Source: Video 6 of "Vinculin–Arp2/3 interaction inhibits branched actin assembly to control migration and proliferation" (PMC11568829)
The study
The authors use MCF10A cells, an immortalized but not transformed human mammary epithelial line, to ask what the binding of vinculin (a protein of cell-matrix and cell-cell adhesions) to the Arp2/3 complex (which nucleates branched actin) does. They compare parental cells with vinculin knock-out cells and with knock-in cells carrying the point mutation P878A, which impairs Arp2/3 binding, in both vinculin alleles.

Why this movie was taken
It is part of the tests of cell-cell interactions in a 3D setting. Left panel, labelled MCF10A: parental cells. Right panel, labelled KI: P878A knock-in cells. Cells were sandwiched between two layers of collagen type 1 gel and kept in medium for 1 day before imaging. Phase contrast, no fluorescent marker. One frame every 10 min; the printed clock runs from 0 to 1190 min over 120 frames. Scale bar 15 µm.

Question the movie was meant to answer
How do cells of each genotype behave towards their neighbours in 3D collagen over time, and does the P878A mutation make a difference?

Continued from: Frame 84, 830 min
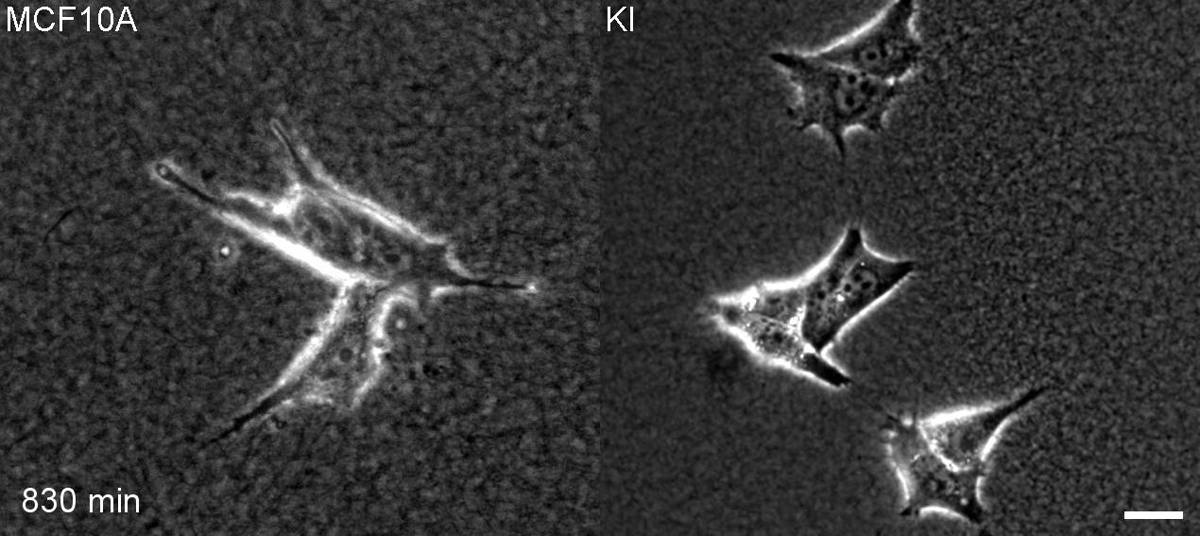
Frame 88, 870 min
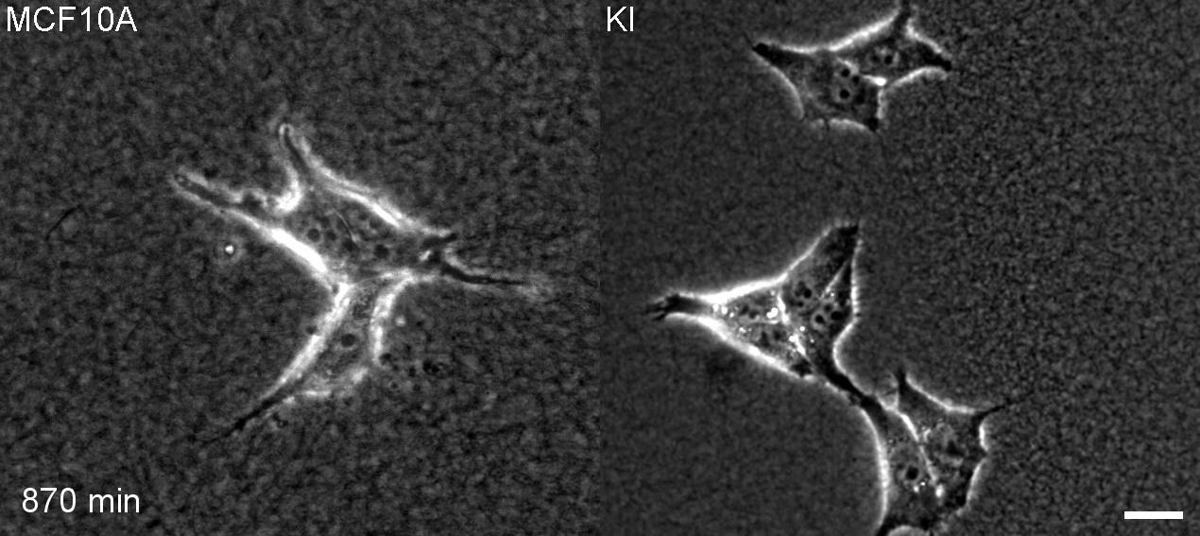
Two separate knock-in groups link up. By 840 min a lowest daughter has pushed a spiky protrusion toward the dark tip of the group of four. Tip and protrusion meet by 850 min, and the thin connection thickens into a dark, concave-sided bridge by 870 min. This probably means the cells are adhering and pulling on each other, though overlap in depth is possible. P878A therefore does not appear to prevent contact between cells that are not fresh sisters; whether the link broadens into a junction is the next test.

Within the group of four, the cell that first pointed the tip draws back to a short corner while its neighbour takes over the bridge, and their border stays intact. The group also extends a new process at its opposite end. The lowest daughters briefly open a notch at 840 min, then regain a long, thinner border. The upper pair stays joined.

The parental group keeps its contacts and long anchors, with only minor remodelling of its tips.

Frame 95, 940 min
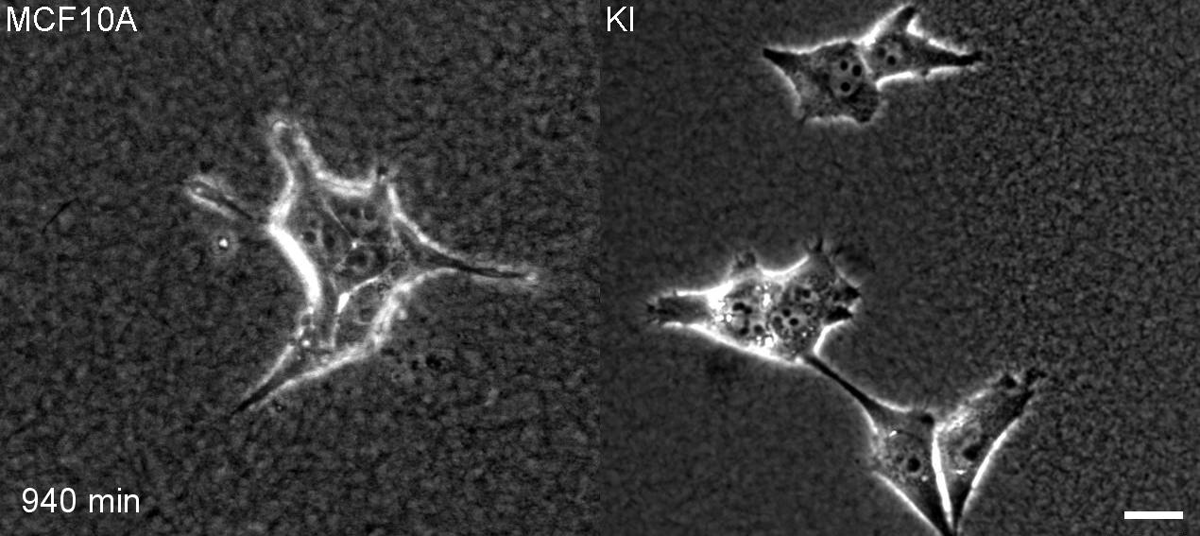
The parental cells now fold the lower cell into their group. A bright pocket opens where it meets its neighbours at 890-900 min, peaks as a triangle at 920 min, then narrows to a slit beside a fine border by 940 min. Meanwhile a neighbour extends down along its flank, so the pocket is probably a gap between cells that closes as junctions lengthen, not a failing contact. Fine inner borders now converge between the nuclei, while one long anchor thins to a stalk with a swollen end.

The knock-in cells remain linked, but over less contact. The group of four withdraws its upper tip and compacts by 920 min, and the bridge to the lowest daughters is drawn into a long, thin strand instead of broadening into a junction. A bright cleft now lines most of the daughters' border, suggesting partial loosening, though thicker edges could mimic it. A notch also shortens the upper pair's contact. This is the first hint of a genotype difference, but earlier mutant contacts narrowed and recovered.

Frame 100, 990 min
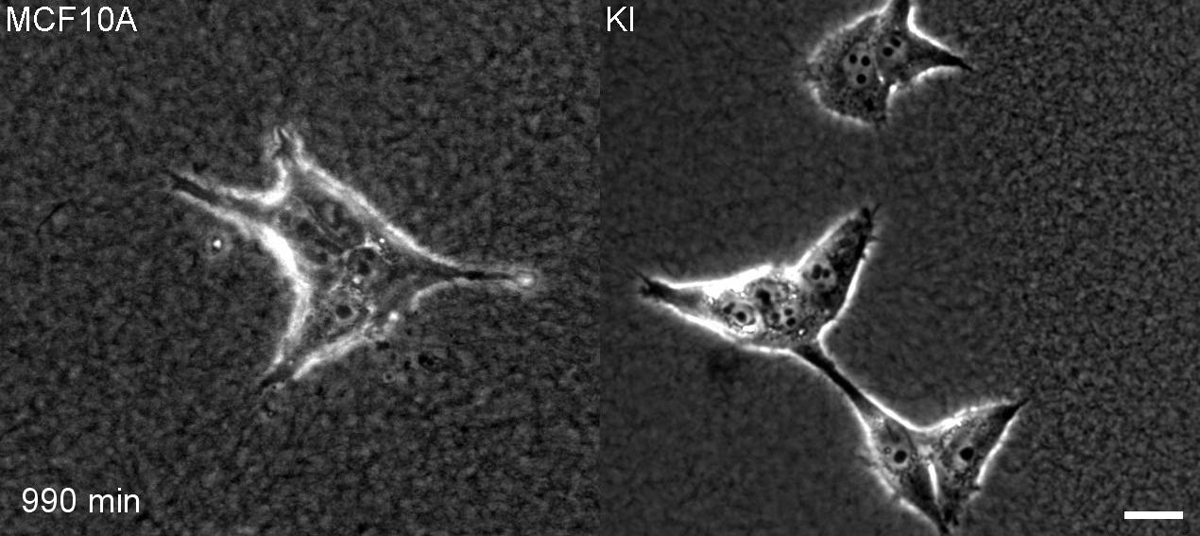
The parental group completes the lower cell's incorporation. The remaining slit closes by 950 min, supporting my reading of a transient gap between cells, and fine borders then run around the central nucleus. The group pulls in an upper corner by 970 min, so its edge straightens into a smooth line, probably a contractile actin cable shared across cells, while the stalk-like anchor thickens at its base and extends again.

The knock-in daughters at the bottom partly separate, then recover. Their cleft opens into a wedge at 960 min as the outer daughter pulls her lower corner away, and becomes an enclosed oval gap at 970 min once the two corners meet again. By 980-990 min the gap has collapsed to a cleft only about 8-10 µm long, with no bright line above it where the cells meet. The upper pair also loses most of its notch as one cell trades its pointed corner for a broad, spiky edge. The group of four extends a new upper process without separating, and its bridge thickens but stays narrow. P878A contacts thus loosen yet reseal, which weakens the genotype difference I suggested.

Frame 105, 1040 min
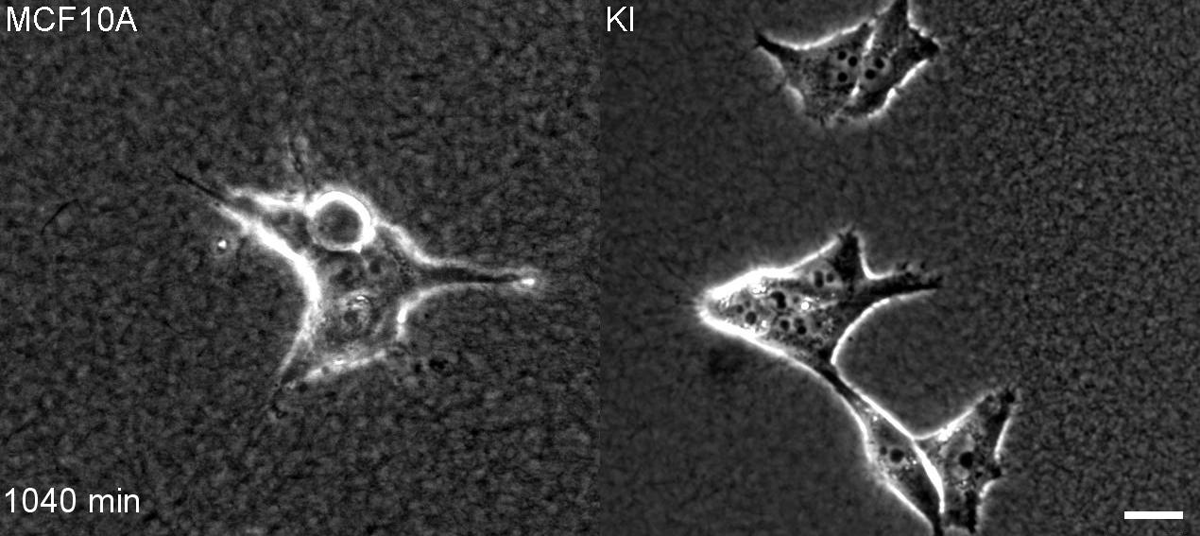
A parental cell is rounding inside the group, probably for mitosis, while its neighbours hold the long anchors. A small bright gap opens at its inner end by 1010-1020 min. The cell then gives up the upper corner, becomes an oval by 1030 min and a sphere by 1040 min, leaving faint strands at its old grip, probably retraction fibres. It remains seated against its neighbours, so rounding has not expelled it, although the bright rim hides how much junction survives.

The knock-in group of four moves its anchorage without separating. One cell pulls in its upper process by 1010 min, new processes push out on that side from 1020 min, and the opposite tip collapses to a blunt end by 1040 min. The bridge holds, and the lowest daughter joined to it is drawn into a spindle. The seal between her and her sister does not last: the short cleft lengthens to about 18 µm at 1000 min and about 30 µm at 1020 min, nearly the whole border. The daughters remain close, but perhaps loosely joined. The upper pair keeps a sharper border while extending outward.

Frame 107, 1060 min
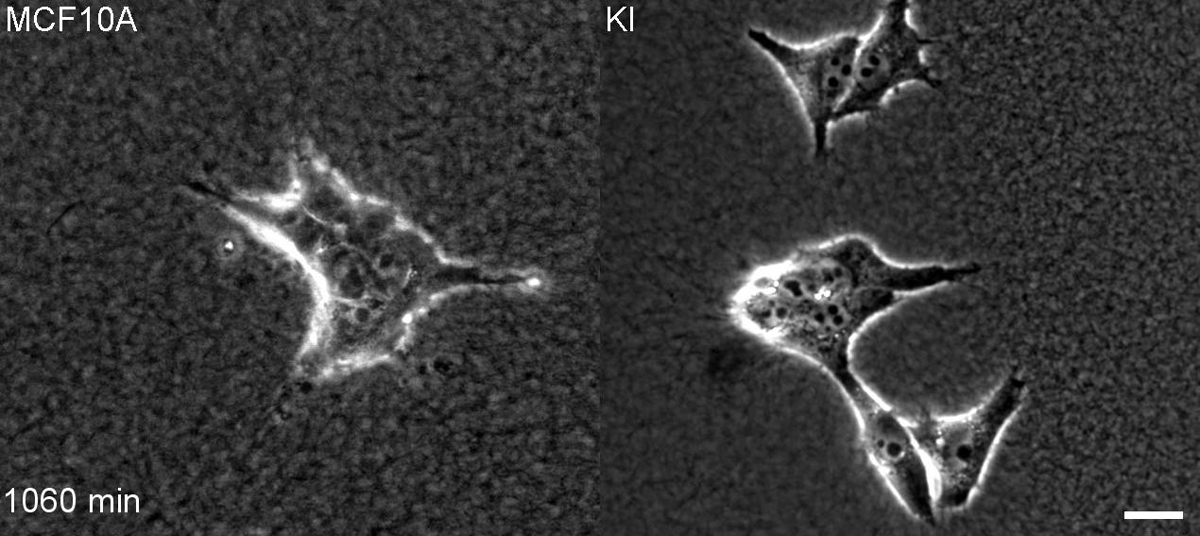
The rounded parental cell was in mitosis, and the group takes both daughters straight back into its sheet. Cytokinesis is complete by 1050 min, with the daughters side by side along the group's edge and a small bright gap where they meet an inner neighbour. By 1060 min they have flattened, the gap has closed and fine borders run among the nuclei, so neighbouring membranes probably press together again within about 10 min. A daughter re-extends a corner where the faint strands had persisted, which supports retraction fibres guiding respreading.

The knock-in group of four compacts as its blunt end pulls in further, trailing fine fibres, while a process on the opposite side lengthens. The bridge persists. The lowest daughters stay loosely joined: their cleft remains bright at 1050 min, but by 1060 min small protrusions appear to cross its upper end, perhaps beginning to reseal it. In the upper pair, one cell trades its broad edge for a new pointed process beside the border, which holds.

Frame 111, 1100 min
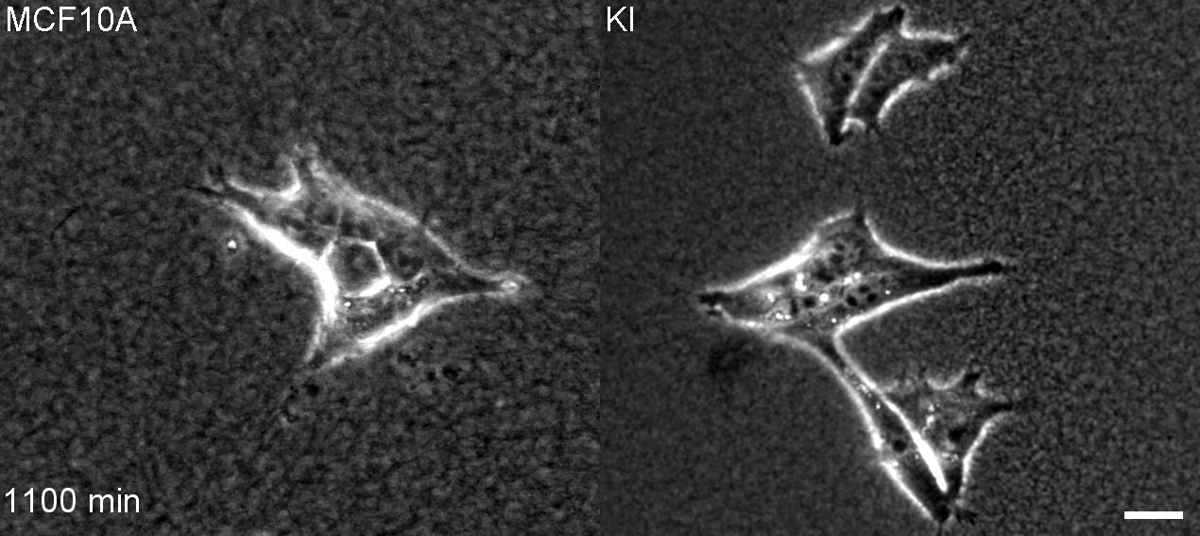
The knock-in daughters at the bottom close their sides together again. Protrusions join the upper border at 1070 min while a wedge still gapes below it. By 1090 min the wedge is enclosed as an oval gap, and by 1100 min it has collapsed to one long, bright border. The contact therefore zips shut, though the brightness leaves tight adhesion unproven. The outer daughter meanwhile swaps a long process for a spiky edge. In the group of four, the blunt end re-extends to a dark tip where fine fibres had trailed, probably retraction fibres guiding its return, and a new corner grips above; the bridge holds. The upper pair pulls in its outer tip by 1090 min but keeps its border.

The parental group draws in its lower bulge, leaving a straight edge between its anchors, which suggests shared contractile tension. From 1080 min the central cell's borders brighten, becoming an angular outline by 1100 min. This may be junctions under tension or thickening, even early mitotic rounding, but the cell remains enclosed by its neighbours.

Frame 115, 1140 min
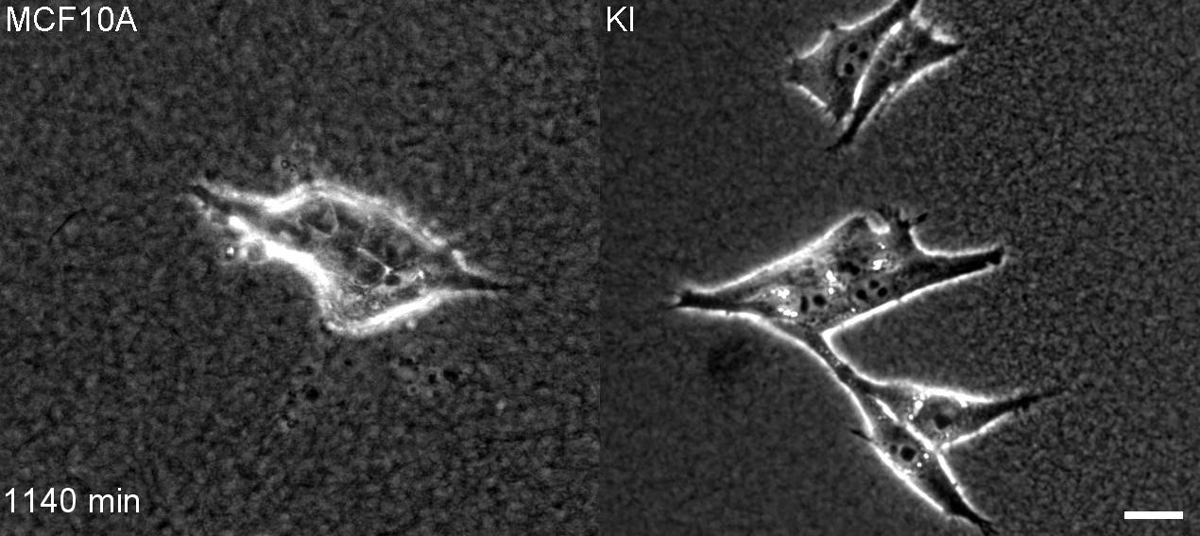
The central parental cell divides while enclosed by its neighbours, so the mitotic reading of its brightening outline was right. It rounds at 1110 min, and at 1120 min a bright cleft crosses its place, with bright gaps at the corners where it meets other cells. The gaps have largely closed by 1130 min and fine borders separate the nuclei by 1140 min, so neighbours probably press back against the daughters within 10-20 min. The group meanwhile gives up its upper and lower corners, narrowing between its remaining anchors.

The knock-in daughters at the bottom peel apart from their lower end: one releases the shared corner and pulls toward a long tip away from her sister. They remain joined near the bridge, where their bright cleft thins to a fine border by 1140 min, so their contact is shorter but probably closer. From 1120 min the bridge appears to continue past the group's lower corner as a slender dark band along its flank, set off by a thin bright outline. The two groups may therefore be lengthening their contact side by side, or one group cell may simply be stretched along the edge. The group of four lengthens one anchor and spreads a spiky upper edge without separating. The upper pair slides and reshapes but stays together.

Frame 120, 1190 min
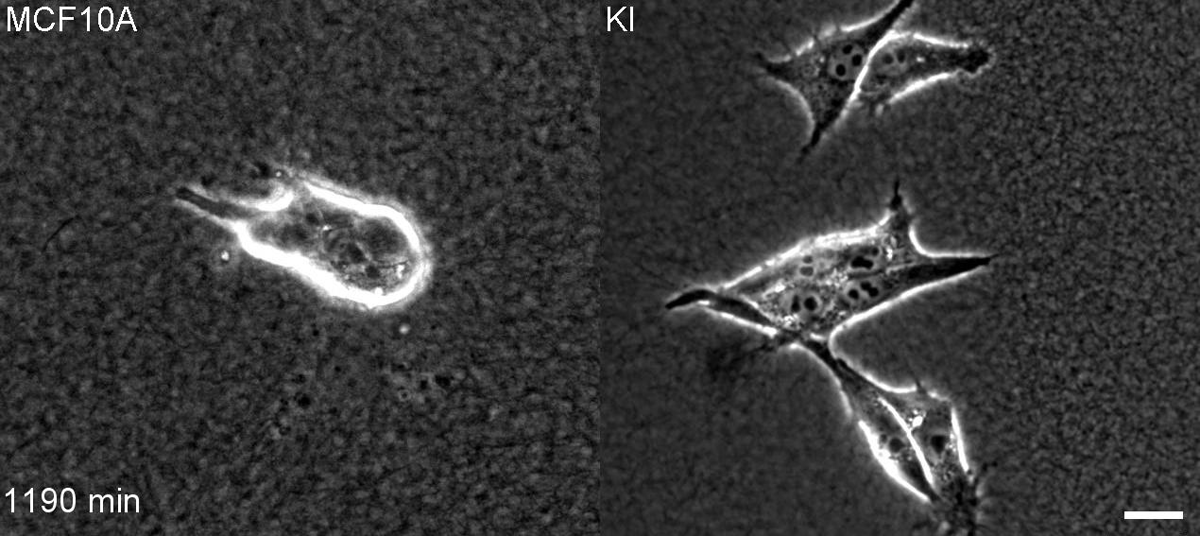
The parental group ends by acting as one compact body. It briefly raises a new upper corner at 1150 min, then gives up its right-hand anchor by 1170 min and that corner by 1180 min, leaving a smooth, bright, rounded end while grips persist opposite. Inner borders stay visible through most of this, so the cells probably contract together under shared cortical tension as matrix grips fail, though the group may simply be thickening.

The knock-in daughters at the bottom reverse their peeling: the outer one withdraws her long tip by 1170 min and swings back beside her sister, lengthening their border, which stays bright. In the group of four, the band along the lower flank runs from the bridge to its own dark tip by 1170 min, and at 1190 min a bright cleft separates the band from the group's edge near that tip. Fresh spikes at the base of the bridge point toward the old dark patch. The link between the groups is therefore kept, but I cannot tell which cell owns the band. The upper pair pulls outward, and a notch shortens its contact.

P878A cells thus remain in contact here, but with individually spiky edges and less stable borders. Looser cohesion is plausible, but one field per genotype cannot establish it.

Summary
Epithelial cells in collagen balance integrin grip on matrix against cadherin adhesion to neighbours, and vinculin carries actomyosin tension at both. Three parental cells, one initially separate, became one multicellular group. Divisions near 170, 230, 1050 and 1120 min left daughters attached, with gaps around the two later ones largely closed within 10-20 min. The lower cell's early touches were lost (490, 660 min); it met the group lastingly from about 670 min and was incorporated by 950 min. By 1190 min the group had released most anchors and compacted into one smooth-edged body, probably through shared contractility.

All four initial knock-in cells divided, near 480, 700, 720 and 800 min. The original pair narrowed to a thin bridge at 100 min, rejoined by 190 min and became a joined group of four. This group met a lowest daughter at 850 min through a narrow bridge, which from 1120 min seemed to run on along the group's flank. The lowest daughters' contact repeatedly opened and closed, while individual cells kept pointed, spiky grips on the gel.

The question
The movie answers partly. Cells of both genotypes find neighbours, divide and stay in contact, so P878A does not abolish adhesion. Cohesion differs: the parental newcomer is absorbed (780-990 min) and the group compacts (1190 min), whereas knock-in cells remain a pair and two groups linked by a bridge, with individually drawn-out cells and bright borders (990, 1190 min). Their contacts are less stable at 30-190 and 940-1190 min; the lowest daughters' bright cleft shortens to 8-10 µm at 980-990 min, then lengthens to about 30 µm by 1020 min. This fits weaker junction expansion, but also stronger protrusion or matrix pull if vinculin normally restrains Arp2/3. Knock-out cells appear only in a companion movie, where they mostly meet and part as singles or pairs, while parental cells there include lasting clusters but also cells that stay alone for hours. Starting spacing differs and each genotype has one field here, so a genotype effect is plausible, not established.

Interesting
1. Neighbours keep contact through mitosis in both genotypes (parental 1040-1060 and 1110-1140 min; knock-in 670-730 min). In other cells, β1 integrins strengthen mitotic cell-cell adhesion with support from vinculin [PMC10104879]; P878A may leave that role intact. Junctions may survive rounding, or re-form quickly. I am confident of contact, less of intact junctions; E-cadherin and membrane reporters would distinguish these.

2. The first link between separate knock-in groups stays a narrow bridge for about 260 min before a band appears along the group's flank, although daughters formed broad borders sooner. P878A may particularly impair expansion of new contacts between non-sisters, or matrix tension may hold the groups apart. My confidence is low: the parental newcomer also took hours to be absorbed. Many paired encounters per genotype, with membrane labels, Arp2/3 inhibition and laser cutting of the bridge, would test this.

3. Cells return to abandoned grips: the knock-in pair follows persistent streaks back to its dark patch at 340-390 min, and corners re-extend where fine fibres remained (1060, 1100 min). Retraction fibres are known to carry a memory of the mother cell's shape, and MCF10A daughters respread into that outline [PMC7614879]; remodelled collagen could do the same for migrating cells. My confidence is moderate; collagen reflection imaging with membrane labelling, and cutting the fibres, would test it.

